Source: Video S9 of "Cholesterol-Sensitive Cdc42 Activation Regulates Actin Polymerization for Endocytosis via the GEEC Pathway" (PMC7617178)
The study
The authors lower cholesterol in cultured cells and ask how this affects a clathrin- and dynamin-independent endocytic route that takes up GPI-anchored proteins and fluid, and the behaviour of proteins at the cell surface.

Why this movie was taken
It is one of several comparison probes filmed before and after cholesterol removal. CHO cells stably expressing the folate receptor (FRαTb line) were transfected with GFP fused to the PH domain of phospholipase C delta, which binds the lipid PI(4,5)P2 (shown in greyscale). Imaging is live TIRF at 37°C with 488 nm excitation, lighting about 90-100 nm next to the coverslip. Cholesterol is lowered mildly with methyl-β-cyclodextrin (2 mM, 30 min in the methods). The legend says before and after are both shown; where the file switches, if it does, is not known. Single panel, recorded at 12 frames per second, displayed at 2. Scale bar 2 µm.

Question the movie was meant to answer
How does the PH-GFP signal at the membrane compare before and after cholesterol depletion?

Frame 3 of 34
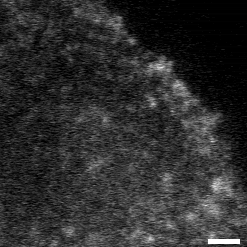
The basal plasma membrane of this CHO cell carries PI(4,5)P2 on its inner leaflet, and PH-GFP reports it by binding the lipid's headgroup reversibly, trading places with a cytosolic pool within seconds in other cells. Lipid kinases make PI(4,5)P2 from PI4P, while phosphatases and phospholipase C consume it. It helps recruit proteins that assemble actin, anchor the cortex to the membrane and build endocytic carriers, including probably those that bring in GPI-anchored folate receptor and fluid without clathrin or dynamin. Removing some cholesterol could disturb that route by altering the lipid itself or the proteins acting downstream, so the experiment asks whether the PI(4,5)P2 probe stays at the membrane.

Here the probe lies across the whole attached surface as a dim, grainy sheet, with brighter patches roughly 0.5 to 1 µm wide concentrated along the free edge and a few scattered further inside. The membrane therefore probably has PI(4,5)P2 available throughout. The patches could be local lipid enrichment, but ruffles, folds or membrane pressed closer to the glass would also brighten in TIRF, and some diffuse signal may be unbound cytosolic probe. The opening title names only the PH-domain probe and no treatment, so this is probably the untreated membrane.

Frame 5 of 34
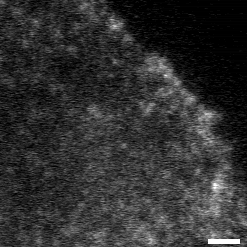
The cell keeps its PI(4,5)P2 probe at the basal membrane: the dim sheet holds steady, so there is no sign of wholesale loss to the cytosol. The border is less quiet. A notch beside the brightest upper patch deepens to roughly 0.8 µm and then partly refills within one frame, probably because thin membrane there lifts from the glass and settles again. The brighter patches along the free edge stay in roughly the same places while their internal texture shifts, and the one near the lower edge persists throughout as a compact spot. Several interior patches fade or spread, though some of that is within the noise of so few photons.

At the stated recording rate this spans only about 0.17 s. PH-GFP and PI(4,5)P2 in other cells diffuse at roughly 0.1 to 1 µm²/s (PMC9698391), so a half-micron patch could blur noticeably in that time. Lasting edge patches are therefore more likely held by folded or closely apposed membrane, or by local PI(4,5)P2 synthesis or retention. Interior fading could be diffusion, probe unbinding or membrane lifting slightly. Nothing here indicates a response to cholesterol removal.

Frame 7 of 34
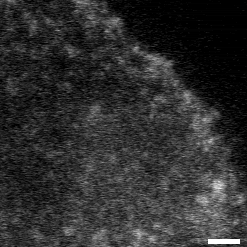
The cell redistributes its PI(4,5)P2 probe locally along the free edge while keeping it on the basal membrane overall. The persistent compact spot near the lower edge brightens, then softens. About 1.3 µm toward the cell interior, a faint dot grows into a patch roughly 0.8 µm wide. The other edge patches change texture but stay near the border, and one interior patch holds its place throughout, so not all interior enrichment is fleeting, as the last note might suggest.

If these frames are about 80 ms apart, new lipid synthesis is probably too slow to build that patch. A small ruffle or fold moving closer to the glass is more likely, although lateral diffusion, probe rebinding and photon noise could contribute. TIRF brightness alone cannot distinguish more PI(4,5)P2 from membrane that has moved closer. The sheet shows no sustained loss, so there is still no evidence of a cholesterol-depletion effect.

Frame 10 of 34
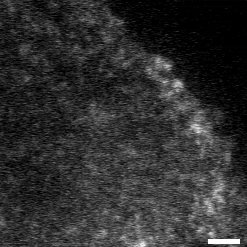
The cell keeps PI(4,5)P2 available along its basal membrane while the probe-rich structures at the free edge rearrange. Midway along the edge, separate patches spread into a branched band and then condense into a bright focus, and further up the probe outlines a ring about 1.5 µm across. The long-lived spot near the lower edge stays compact until the last step, then stretches into a dimmer streak, so it is not a fixed structure. The edge near the top dims, while the broad interior patch persists, though more diffuse.

Actin-driven ruffles usually move only about 0.1 µm/s, too slow to reshape a patch every 80 ms. Bound probe diffusing and exchanging with the cytosol is fast enough, and chance gathering of probe molecules can make a focus or ring for a frame. Membrane undulating against the glass probably adds to this at the edge. Since the edge gains and loses signal in different places without general loss from the sheet, nothing here indicates a cholesterol effect.

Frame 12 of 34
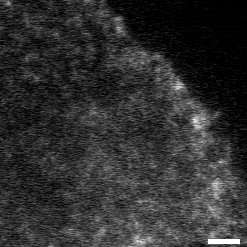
The cell takes apart the PI(4,5)P2 probe ring at its free edge while holding two neighbouring foci nearly in place. The ring first opens into a bent band along the border, then fades into a diffuse patch. The focus just below it and the one midway along the edge stay bright, the latter shifting by about 0.4 µm. The border near the top, which had dimmed, gains a compact bright spot.

A ring could suggest a cup-shaped ruffle about to take in fluid, but this one opens rather than closing, so there is no sign of uptake. At the stated frame rate, lateral diffusion could blur its thin rim in about two frames, though flattening or lifting of a fold would look similar. The surviving foci more likely need a membrane fold, close apposition or local lipid retention. The interior sheet remains labelled, again without evidence of a cholesterol effect.

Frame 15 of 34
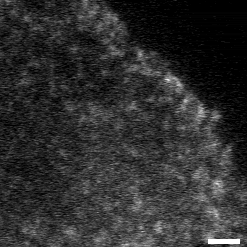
The cell disperses and then re-gathers PI(4,5)P2 probe along a free edge that shows no net advance or retreat. The focus midway along the border spreads into a broad patch within one frame, the one above it then smears into a band, and finally probe sharpens into a curved rim about 1 µm long with smaller spots below. The compact spot near the top also broadens into a patch.

Diffusion and probe exchange could account for the spreading. On average diffusion cannot sharpen a patch, but random arrival and clustering of a limited number of probe molecules can do so briefly, so the new rim could be chance as well as membrane settling closer to the glass, folding or retaining the lipid. The midway focus dispersed so fast that my last note overstated how firmly it was held; the lower-edge spot, which becomes compact again in place, fits a local hold better. A tiny projection beyond the border also brightens, perhaps a filopodium or retraction fibre. The sheet remains labelled, with no sign of a cholesterol effect.

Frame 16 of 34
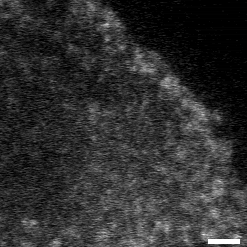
The cell relaxes the sharp probe-rich rim it had just formed, while keeping PI(4,5)P2 probe along the same stretch of free edge. The curved rim becomes a softer, rounded patch about 1 µm across, the two spots below it merge into a band hugging the border, and the patch above brightens modestly. One interior patch behind this edge fades into the sheet.

At the 0.14 to 0.3 µm²/s measured for PH probes and inner-leaflet lipids in HeLa cells (PMC9698391), molecules spread only about 0.2 to 0.3 µm in 80 ms. That could soften a thin rim without any lipid being broken down; probe exchange or slight membrane flattening would look similar. The lower-edge spot softens but stays put, which still fits a local hold, although it is now roughly a quarter dimmer than at the start while the sheet is unchanged. The border and its tiny projection also keep their places, so a cut across a 30-minute cholesterol-depletion step is unlikely here. The sheet remains labelled, with no sign of probe loss.

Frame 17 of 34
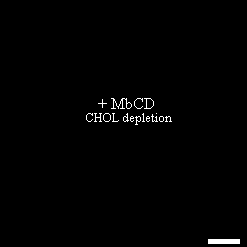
The cell is out of view here: a title card announcing cholesterol depletion with methyl-β-cyclodextrin replaces the PI(4,5)P2 signal, so the darkness is not probe loss. The restless edge patches seen so far were therefore very probably the untreated state. My repeated remarks about no cholesterol effect describe that baseline, not resistance to treatment.

Cyclodextrin takes cholesterol from the outer leaflet, and because cholesterol flips rapidly between leaflets, the inner leaflet should lose some too. PI(4,5)P2 itself is not the target, but in fibroblasts cholesterol depletion lowered it at the plasma membrane and weakened membrane-cytoskeleton attachment, and other cell types respond differently (PMC3539649). This study's own supplement reports that filipin, another cholesterol agent, sends the PH probe to cytosol and nucleus until cholesterol is restored. If PI(4,5)P2 falls here, the basal sheet should dim; if it survives, sheet and edge patches should remain. Roughly 30 minutes of treatment probably separates the two parts, and the next cell may not be the same one.

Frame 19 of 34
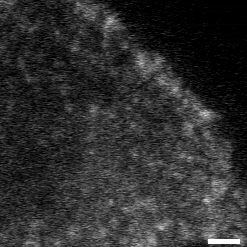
The cell shown after the depletion card still looks untreated. Its PI(4,5)P2 probe lies in the same grainy sheet at the same brightness, and the patches along the free edge, including the pair high on the border, sit nearly where they did just before the card. The resemblance is as close as between consecutive untreated frames, whereas in this cell most of the changing probe pattern turns over within about five frames. A 30-minute treatment could not preserve such short-lived patches, so this is almost certainly one more untreated moment placed behind the card during editing.

It therefore says nothing yet about whether PI(4,5)P2 survives cholesterol removal. As a baseline it shows one further step of ordinary exchange: the patches on the upper border spread along the edge and a focus forms at the pointed corner, while the sheet and border stay as before. If the cell is depleted, the change should appear as a break in both pattern and brightness.

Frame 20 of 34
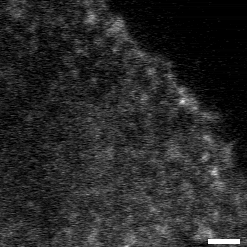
The cholesterol-depleted cell probably first appears here, still holding PI(4,5)P2 probe at its basal membrane but dimmer. Sheet and edge band both lose about 15% of their brightness at one step, after staying level throughout the untreated part, and the patch pattern breaks. The differences from the previous frame are therefore not an 80 ms rearrangement. A bright focus sits in a band midway along the border, the broad upper patches are replaced by a thin rim, and two compact spots lie behind the lower edge, where the long-lived untreated spot has faded further. The outline and its projection match, so this is almost certainly the same cell.

The drop fits modest PI(4,5)P2 loss, as reported after cholesterol depletion in fibroblasts (PMC3539649). It could also come from bleaching during the gap, a small change of focus or laser power, or membrane lying slightly higher. Most of the signal remains, so wholesale release of probe to the cytosol has not happened.

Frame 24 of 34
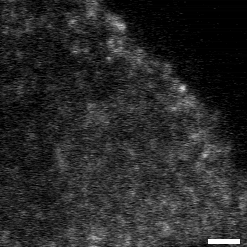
The cholesterol-depleted cell keeps PI(4,5)P2 probe at its basal membrane and goes on rearranging the enriched patches along an almost stationary border. Midway along the edge, the band with its bright focus rounds into a patch about 1 µm wide, spreads into a wedge, splits into lobes and ends as a compact dot beside a fading haze. Just above it the border draws back about 0.2 µm. The patch near the top persists throughout. The compact spots behind the lower edge blur into a diffuse band before a focus reappears close to where one had been.

Blurring fits diffusion and probe exchange; refocusing could be membrane folding or settling toward the glass, local lipid retention, or chance gathering of few probe molecules. Further inside, a soft patch brightens where the untreated cell had one, which suggests a lasting close contact, and a short streak beside it strengthens for several frames.

The membrane therefore still forms both lasting and fleeting enrichments, much as it did untreated. The sheet holds steady near 86% of its untreated brightness, so most probe stays bound, with a modest lipid loss possible.

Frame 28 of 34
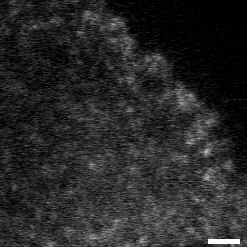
The cholesterol-depleted cell now reshapes its free edge as well as the probe within it. The upper border becomes scalloped: a rounded lobe moves out by roughly 0.3 µm beside a deepening notch, and a darker hollow about 1 µm across opens behind it, reaching about half the brightness of the sheet. The lobe only returns to where the border lay in the untreated cell. Membrane lifting and settling through the thin TIRF layer therefore fits better than new protrusion, and the hollow is probably membrane raised from the glass. The border dot broadens into a patch that lasts, and new patches form farther down beside a focus that stays nearly in place. Inside, the streak fluctuates and the soft patch weakens.

The lobe crosses that distance in two frames, over 1 µm/s, much faster than typical actin-driven protrusion but plausible for membrane changing height. The untreated border showed a notch at least as deep, so this is not evidence of a cholesterol effect. PI(4,5)P2 probe remains at the membrane, with the sheet no dimmer than at the start of this part.

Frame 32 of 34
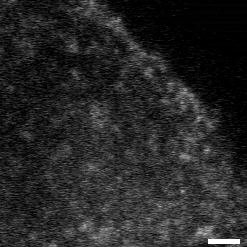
The cholesterol-depleted cell smooths its scalloped edge again while keeping PI(4,5)P2 probe along it. The lobe first brightens at its tip as the dark hollow behind it begins to refill. The notch then shallows from about 0.6 to 0.3 µm over two or three frames, mainly because membrane reappears within it, leaving a nearly straight border with a thinner, patchy rim of probe. Refilling of both hollow and notch suggests raised membrane settling back against the glass; cortical or membrane tension may help.

The focus near the lower edge dims once and reappears in place, and an interior spot lasts for several frames before fading, so some enrichments still seem locally held. Elsewhere an interior patch broadens and edge patches soften. The edge band loses roughly another tenth of its brightness while the inner sheet loses only a few percent, so the edge is giving up some of its extra probe or close contact. The sheet remains labelled: depletion has neither emptied the membrane of probe nor visibly stopped its rearrangement, although the signal stays below the untreated level.

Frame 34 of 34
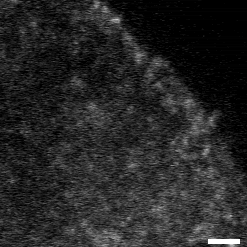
The cholesterol-depleted cell ends the movie still holding PI(4,5)P2 probe along its basal membrane and still rearranging it at the free edge. The upper border stays smooth for one frame, then shows a slight notch beside a low, probe-rich lobe; it is no deeper than the irregularities seen earlier, so it is ordinary edge restlessness and not a second scalloping. Near the corner, the compact spot just behind the border stays in place throughout. Its neighbour lasts one more frame, then disperses into a faint, incomplete loop. The loop could be a shallow membrane fold or chance patches in noise; nothing shows a vesicle being taken in.

Across both parts, the labelled sheet and shifting edge enrichments survive depletion, so wholesale PI(4,5)P2 loss is unlikely to explain any block in GPI-anchored protein uptake. The sheet ends about 19% dimmer than untreated, which could be modest lipid loss, bleaching or a small change of focus. A fault in downstream regulators remains plausible: other work from this field reports that cholesterol removal reduces recruitment of ARF1 and Cdc42 to the membrane (PMC5943408). That is not tested here.

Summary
PI(4,5)P2 on the inner leaflet of the plasma membrane recruits proteins that build actin and endocytic carriers, and PH-GFP reports it by binding reversibly. In the untreated part (frames 3-16, about 1.2 s at the stated 12 frames per second), the cell carries probe as a dim basal sheet of steady brightness, with brighter patches along its free edge that spread, refocus and briefly form a ring (frame 10). A depletion card fills frames 17-18. Frame 19 almost certainly still belongs to the untreated part: its patches and brightness continue frame 16. The depleted part is therefore frames 20-34. There the same cell shows a similar but dimmer pattern that still rearranges, and its upper border scallops and smooths (frames 26-32). The pace suits probe diffusion and exchange, with membrane height changes adding to it at the edge.

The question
Most PI(4,5)P2 probe stays at the basal membrane after cholesterol depletion, but the signal is lower. The sheet drops by about 14% between frames 19 and 20 and is about 19% below untreated at the end. The edge band falls slightly more, about 19% on average. The break is sharp, and the untreated part did not bleach. Modest PI(4,5)P2 loss would explain it, as reported in fibroblasts (PMC3539649), but bleaching between clips, focus, laser power or membrane height could too. Patterns turn over at a rate indistinguishable from untreated, losing about 40% of their changing part per frame in both. The movie argues against wholesale probe loss, the outcome the study's supplement reports for filipin. One cell without a membrane reference cannot settle the modest drop. It shows neither uptake nor Cdc42, so a downstream defect remains untested here.

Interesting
1. The cell outline, its tiny projection and a soft interior patch coincide before and after depletion (frames 3, 16, 24, 34), so this is almost certainly the same cell, barely moved. The patch could be an adhesion or close contact; uneven illumination is less likely, as the other movies checked do not share the pattern. Confidence: high for the cell, low for the patch. Test: image a membrane dye and paxillin, then move the stage.

2. The edge scallops in both states: a notch about 0.8 µm deep in untreated frame 4, about 0.7 µm in depleted frame 28. The depleted lobe returns to the untreated border line, so lifting and settling of membrane is more likely than protrusion. I see no cholesterol effect on edge movement. Confidence: moderate. Test: a membrane dye imaged at two TIRF depths, with F-actin label.

3. The edge fluctuates more than the interior, about three times in relative variance, although it is brighter. Simple probe-number noise should be smaller there, so folds, height changes or local retention of PI(4,5)P2 probably contribute. Confidence: moderate for the excess, low for the cause. Test: ratio PH-GFP to a membrane marker, add a non-binding PH mutant, and inhibit actin.

